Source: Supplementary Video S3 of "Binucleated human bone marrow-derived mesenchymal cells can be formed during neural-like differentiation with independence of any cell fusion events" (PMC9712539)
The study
The authors culture mesenchymal stromal cells from bone marrow of healthy adult volunteers (passage 3-4), place them in a neural induction medium (retinoic acid, dibutyryl cAMP, BDNF, GDNF, IGF-1) after 2 days in serum-free basal medium, and follow cell shape and nuclei by live imaging.

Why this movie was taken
It is part of the description of cell shape during induction. It shows living cells on a collagen IV-coated surface in what appears to be phase contrast, as a single panel with a greenish tint. Cultures were transfected with histone H2B-GFP (a nuclear label), but no separate fluorescence is evident in the first and last frames. A white arrow marks a cell in the first frame; its meaning is not stated. Images were taken every 30 min within the first 71 h after induction medium was added; no clock or scale bar is visible in those two frames, so the exact times are unknown. The two frames look very different, so whether the field is the same throughout is unsure.

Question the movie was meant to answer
Does the shape of individual cells change over time in induction medium, and if so, how?

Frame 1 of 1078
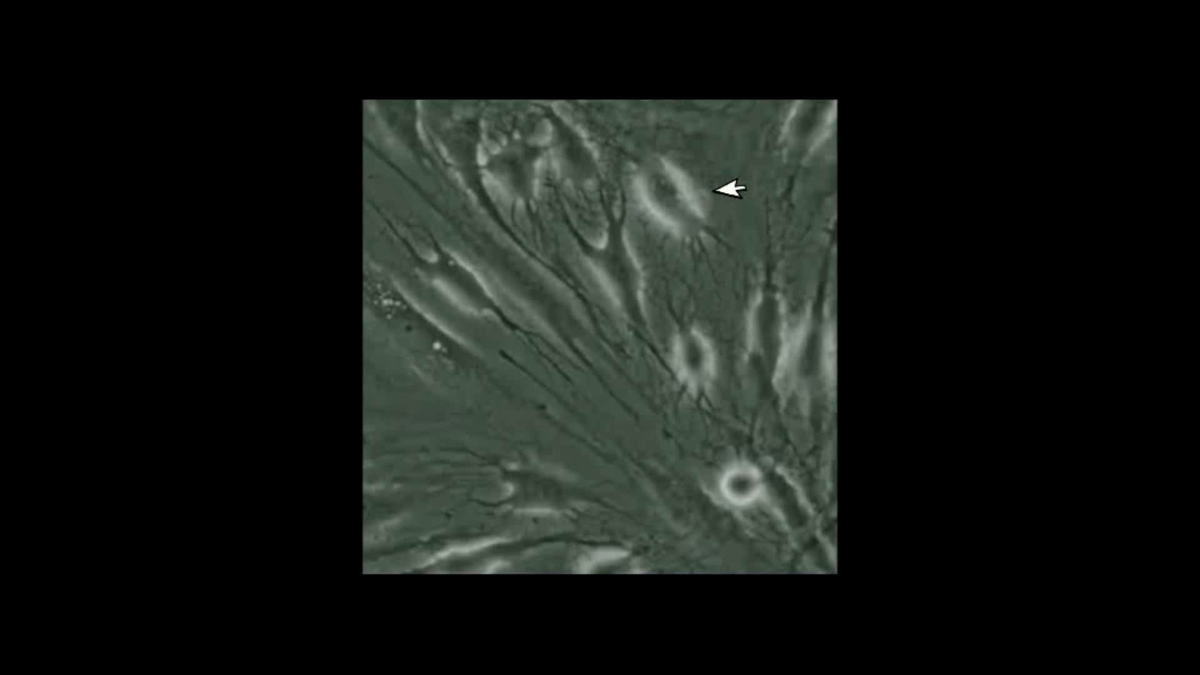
Bone marrow mesenchymal stromal cells normally lie flat and spindle-shaped, held to collagen by integrin adhesions and kept under tension by actin-myosin bundles, while microtubules and intermediate filaments support their long extensions. The induction medium pushes on this balance: in many cell types, raised cAMP (here from dibutyryl cAMP) lowers RhoA-driven contractility and dissolves stress fibres and adhesions, so the cell margin collapses and leaves branched arms. Retinoic acid and the growth factors are expected to act more slowly, through gene expression. The movie asks whether single cells change shape under this treatment, and whether they do so once or repeatedly.

The culture is already mixed. Some cells remain long and aligned with their neighbours, several ending in forked, tapering processes. Others, including the arrowed cell, have drawn their cytoplasm into a thick, compact body, shown by the bright phase halo, with fine branches at the edge. One cell is nearly spherical; it could be fully retracted, entering mitosis or dying. A cell near the top carries rounded bulges, probably blebs.

One frame cannot tell whether these branches are growing out or were left behind as the margin withdrew, and neuron-like shape alone does not show neural identity.

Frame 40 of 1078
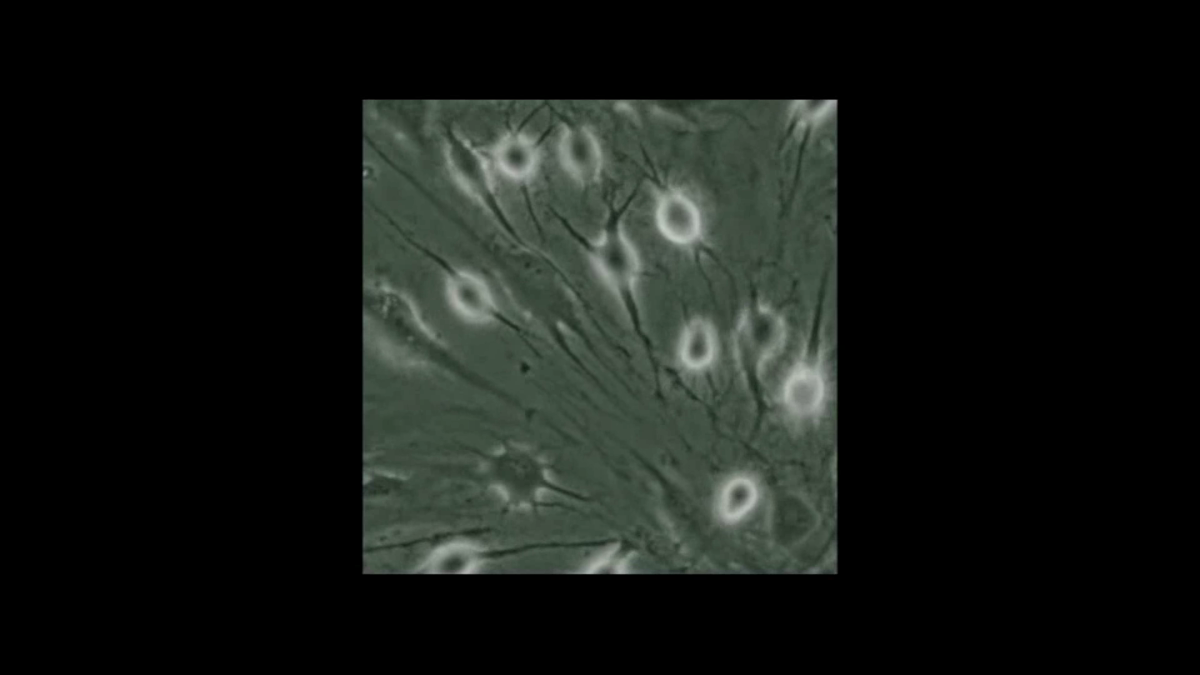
Cells across this field are pulling in their flat margins and gathering cytoplasm into tall, rounded bodies, while still-attached strands become their arms. The arrowed cell collapses early into a bright oval and stays compact, with thin processes at both poles. The formerly blebbed cell rounds more gradually, leaving several radiating arms. Because bodies shrink while many strands hold their place, retraction explains much of this branching, though some processes may also be growing. Adhesion loss as cAMP signalling dismantles stress fibres could produce this; cortical actomyosin contraction is an alternative, and phase contrast cannot separate them.

The response is uneven: the lower-left cell becomes star-shaped but stays flat. Rounding may also be reversible, since one of two overlapping cells beside the arrowed cell's neighbour rounds up, then broadens into an irregular outline. The initially spherical cell becomes oval without dividing or fragmenting, which favours retraction over mitosis or death.

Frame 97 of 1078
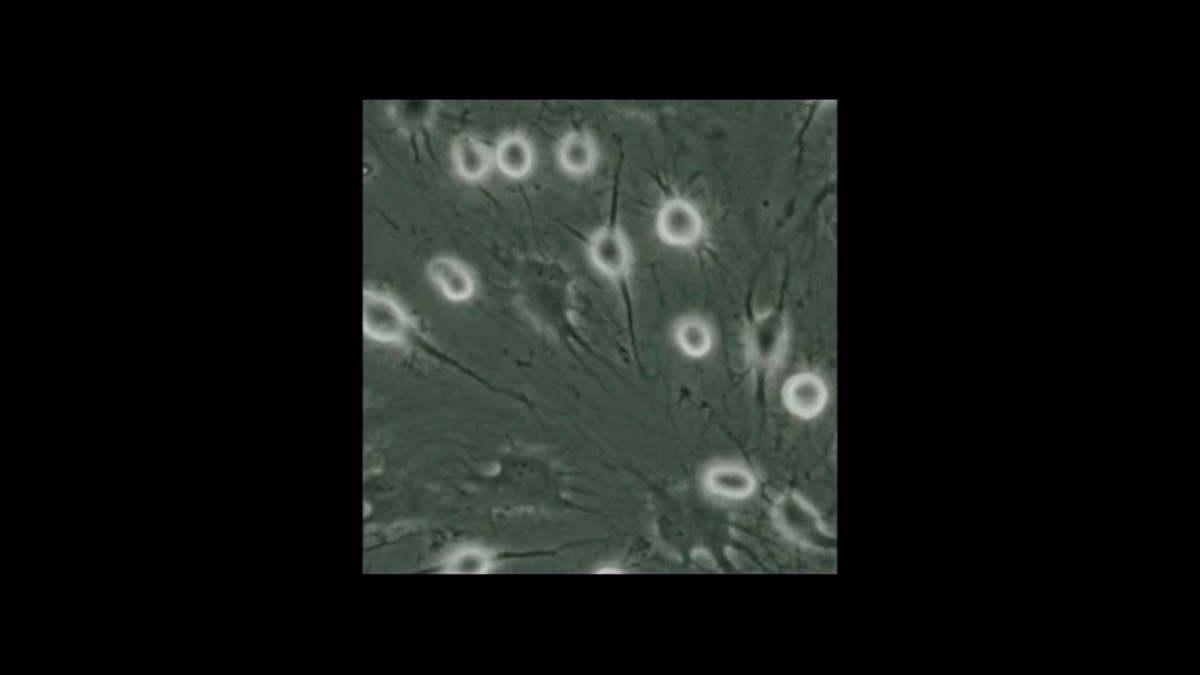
Cells are now losing and making processes at the same time, so the branched shape is transient. The bipolar cell on the left withdraws both processes and becomes a smooth oval that shifts and turns, probably because its last firm attachments have released. The rounded cell at the right edge also loses its long arm, and neither divides. A strand between the rounded cells thins and leaves beaded remnants, which suggests that some processes break off.

The central cell does the reverse: its forked upper arm resolves into one unbranched process, whose tip then advances most of a body-diameter in about an hour while the body stays put, ending on a dark speck that was already there. Simple withdrawal of the margin cannot explain this advance. Tip growth driven by microtubules and actin could, but so could cytoplasm refilling a thin strand that still ran to the speck.

Flat cells are joining late: the far-left cell thickens above a persistent tail, and others develop scalloped margins pinned at remaining adhesions. The lower-left star-shaped cell deepens its scallops, then flattens again, strengthening the case for reversibility.

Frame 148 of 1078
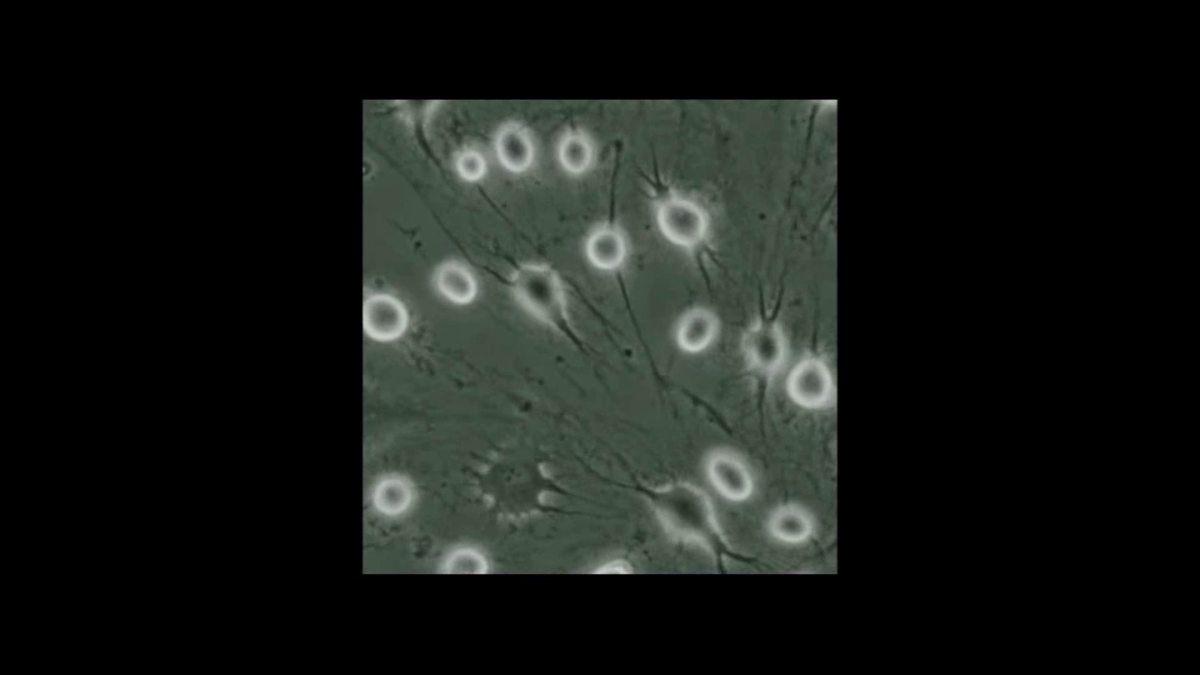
Contraction has now spread to most of the remaining flat cells, but it leads to different shapes. The flat cell at the left edge draws into a scalloped star and then quickly into a smooth ball, while the two broad cells left of centre and at lower right compact more gradually and stop as multipolar bodies on thick, tapering arms. How many adhesions hold probably decides between ball and star. The far-left cell loses its tail, leaving specks on the substrate.

Rounding is not an endpoint: the upper-right round cell becomes oval as its fine fringe gives way to sturdier branched arms at both poles. The central cell rounds and drops its side branch, yet its lower process lengthens, and its upper tip swells, loosely like a growth cone. The beaded strand I read as broken remnants thickens into a continuous segment that the lower process now seems to meet, so it may be living cytoplasm.

The star-shaped cell at lower left tightens and partly relaxes again. One upper-left round cell shrinks markedly, perhaps dying.

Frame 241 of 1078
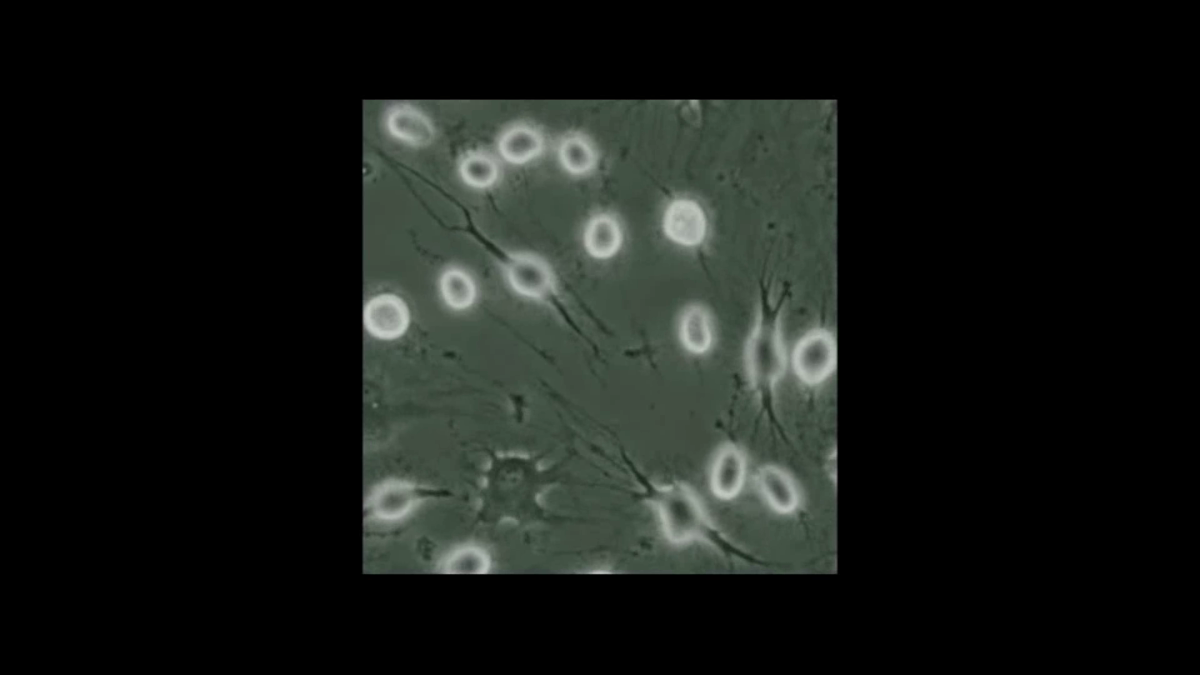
Cells keep moving between shapes, and a rounded cell can now be seen making a new process. The lower-left ball sends out a fine strand that thickens into a stout arm while the body becomes pear-shaped, so rounding does not end process growth. The central cell goes the other way: both long processes disappear quickly, leaving a smooth oval, and the segment below breaks into clumps, so any continuity with it was brief.

The cell left of centre narrows from a multipolar body to a spindle as its upper strands merge into a forked trunk, probably by cytoplasm drawing together between shared anchor points. At the right, two neighbours touch through lobes and part; one then becomes a spindle with branched ends.

The star-shaped cell spreads almost flat, then contracts again, consistent with cycling tension. The upper-right cell loses its arms and becomes uniformly bright; it may be very tall, loosely attached, entering mitosis or dying. The small round cell I suspected was dying has re-enlarged, which weakens that reading.

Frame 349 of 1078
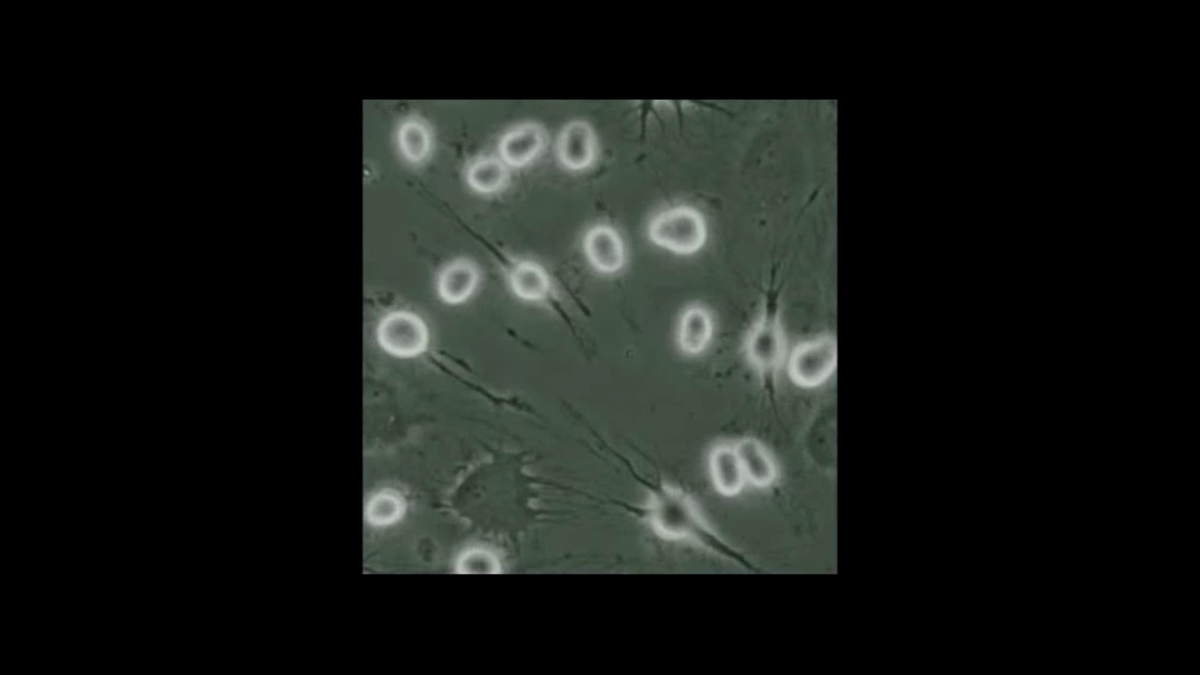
Rounded cells are re-extending along routes marked by old remnants, which suggests those strands stay as thin tethers or adhesive tracks. The central cell quickly puts a slender process down to the clump left below it, holds it, then lets it fade. Later, the left-edge ball joins a chain of specks that fills in as one long, beaded process. Cytoplasm refilling a tether and a tip regrowing along a track would look alike here, so my statement that the central cell's contact with its remnant was brief may have been premature.

Other cells simplify: the lower-left ball withdraws its new arm, and the spindle left of centre loses its fork. The right-hand spindle compacts and shortens its lower branches while a fine upper process lengthens, so its poles behave independently.

The star-shaped cell repeats its flattening and contraction. The arrowed cell, at upper right, soon regains a dark centre without dividing, then repeatedly bulges out a single rounded lobe and takes it back. H2B-GFP in a companion movie of this field places the nucleus inside the lobe, so nuclear displacement, not a growing process, shapes it; such nucleus-driven protrusions are reported in these cells (PMC10848534). Two already separate round cells meet and pivot side by side, so this pairing is contact between mobile, weakly anchored cells, not division.

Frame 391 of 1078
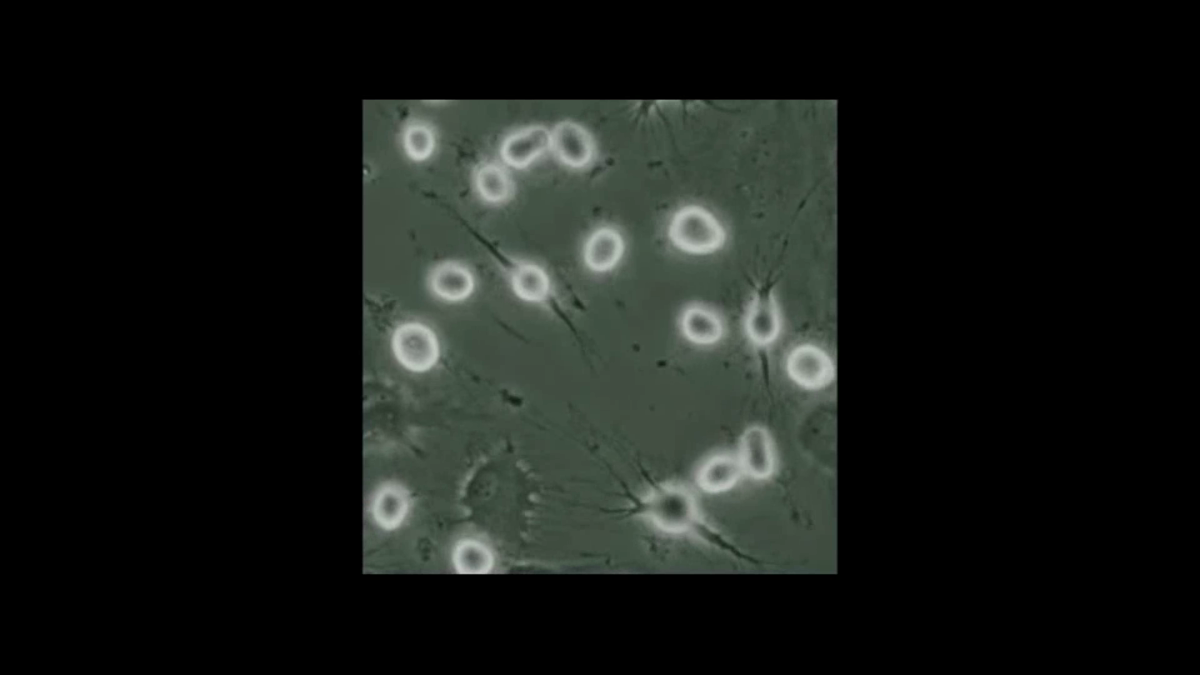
Long processes are giving way while their attachment points persist. The left-edge ball keeps its refilled process for much of the interval, then loses its thick proximal part quickly, leaving an isolated clump and specks on the same track. Cytoplasm draining into the body or the strand breaking could both do this; the clump staying in place suggests local adhesion. The lower-right multipolar cell reduces its upper and left arms to short, branched stubs, with faint threads beyond them that resemble retraction fibres, yet keeps its opposite arm, so retraction is local to each process.

The right-hand spindle remodels differently: its body narrows as its lower brush of branches becomes one slender, longer process, probably by branches merging or one outlasting the rest. The left-of-centre spindle barely changes, so some bipolar shapes are fairly stable.

The star-shaped cell flattens and recontracts again. The paired round cells hinge from side-by-side to nearly end-to-end contact, further evidence of loose anchorage. No cell visibly divides.

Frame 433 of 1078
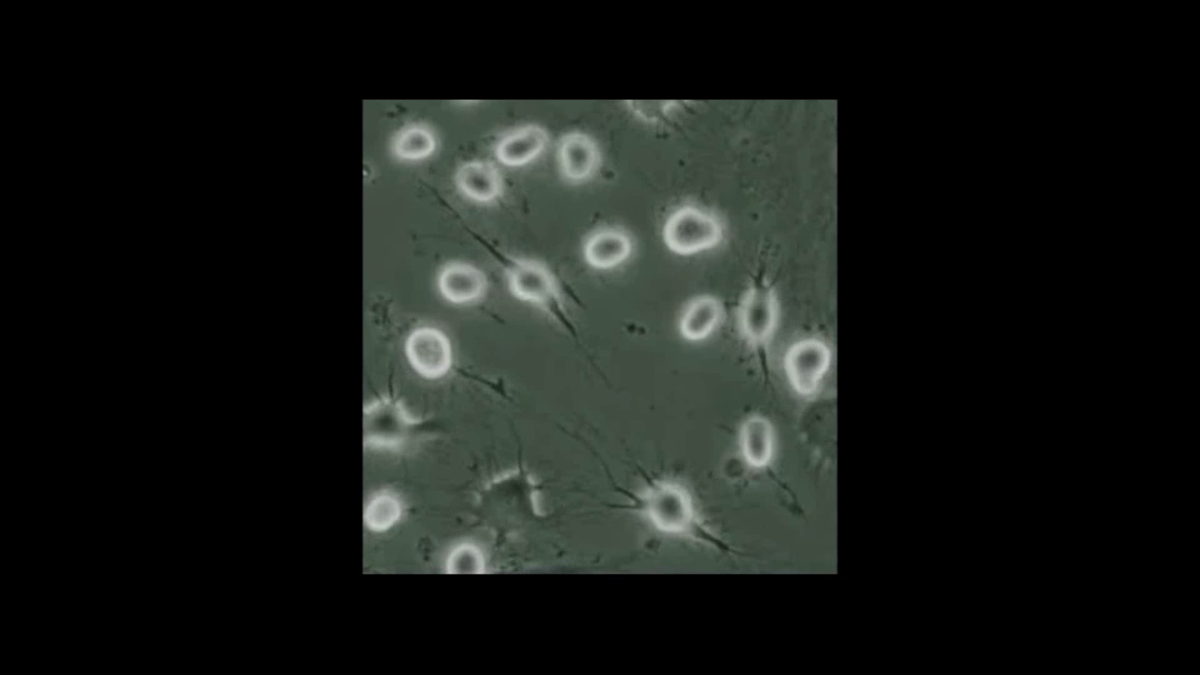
Weak anchorage now costs the culture a cell. One of the paired round cells at lower right folds against its partner, then takes a narrow, bright form beside the multipolar cell, blurs into a large out-of-focus disc and is gone. It most likely lifted off the collagen and floated away; death with detachment, or lysis, is also possible, and the small dark body left behind does not decide between them. Its partner stays, and a faint, speckled track beside it fills into a firm process.

The left-edge ball also rebuilds its lost process, abruptly and late, back to the same clump. Regrowth at old sites in two cells strengthens the idea that remnants guide or tether new processes.

Contraction also reaches the flat cell at the left edge, which gathers into a scalloped body, and the star-shaped cell contracts again. The right-hand spindle loses its long upper thread while its body broadens, whereas the left-of-centre spindle's lower tip advances.

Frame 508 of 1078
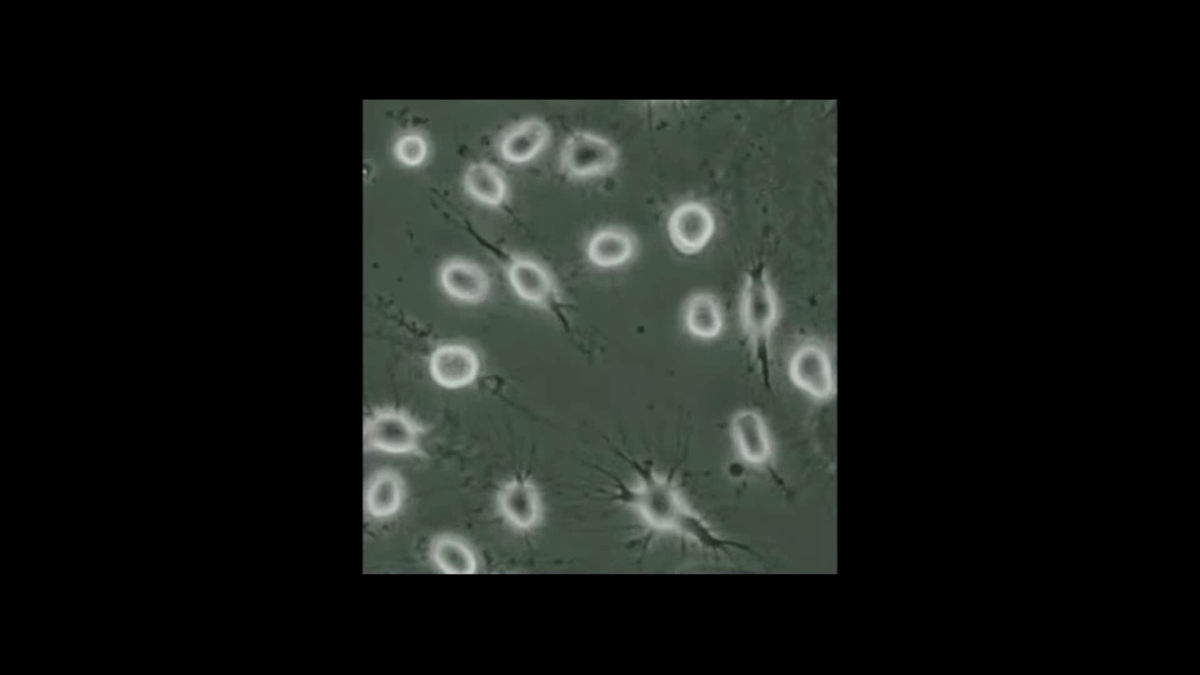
The star-shaped cell at lower left breaks its cycle of partial contraction. It flattens once more, then its scalloped margin collapses inward, first to a star and quickly to a small ball with short spikes, which stays compact and ends slightly oval. Probably enough adhesions finally failed to let cortical tension gather the whole body, though earlier reversals mean it could spread again.

The lower-right multipolar cell goes the opposite way: its smooth, haloed body lowers and broadens, its lower arm thickens, and many fine spikes fan from its margin. These could be new filopodia or old retraction fibres refilling; either way, branching here accompanies partial re-spreading, not only retraction.

The left-edge ball's process thins, refills, then empties again to a loop on the same track, while a fine thread reaches toward the multipolar cell's arm. Whether the two cells join is unclear.

The left-of-centre spindle loses its lower side branch and its main lower process later shortens, so my reading of it as fairly stable held only temporarily. No division is visible.

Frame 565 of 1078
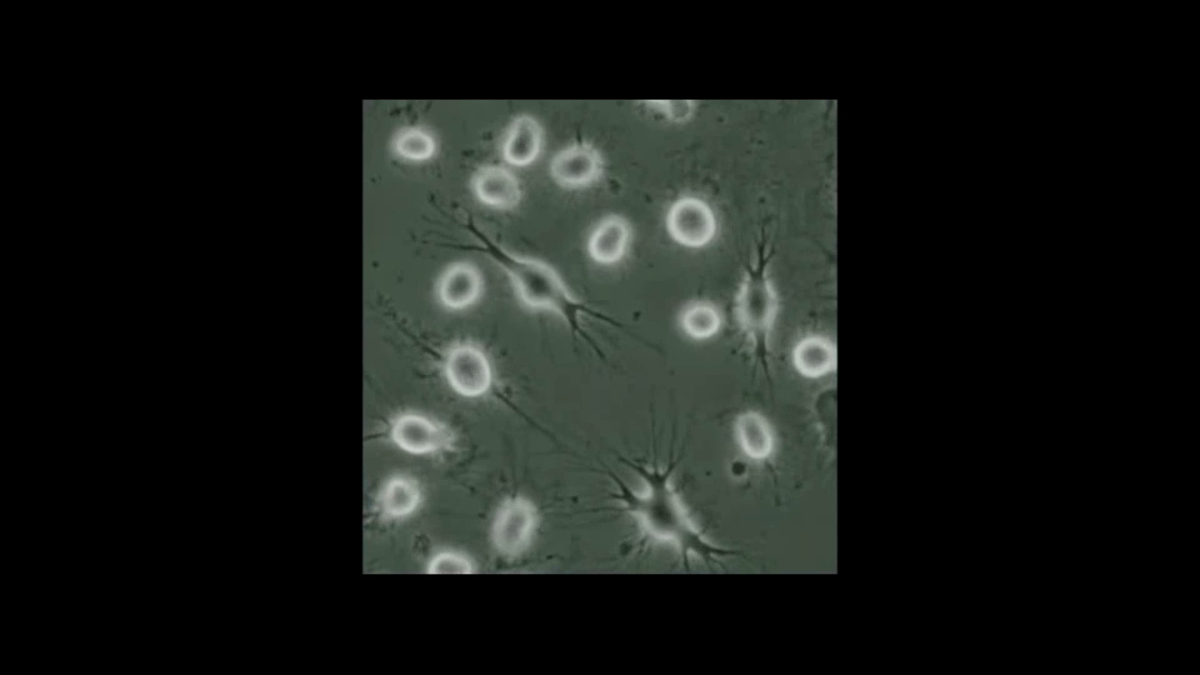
Several elongated cells are rebuilding branches at their poles while staying elongated, so they change shape without first rounding up. The left-of-centre spindle reverses its recent shortening: its lower pole soon sends out several diverging processes, and later its upper trunk thickens and forks. Its body also lengthens and its centre darkens, consistent with cytoplasm spreading lower and wider. New tip growth, probably driven by actin and microtubules, fits the lower fan; some upper branches follow an old speckled track and may be refilled tethers.

The right-hand spindle again treats its poles separately, shortening its lower process while its upper brush lengthens. The multipolar cell keeps its radiating arms and stays spread.

The contracted flat cell at the left edge compacts further into an oval, briefly extends a thin, looped sheet and side process, then replaces them with a ruffled or blebbing pole. The neighbouring ball's process refills and thins once more. The former star-shaped cell has not re-spread and keeps only a fringe of spikes.

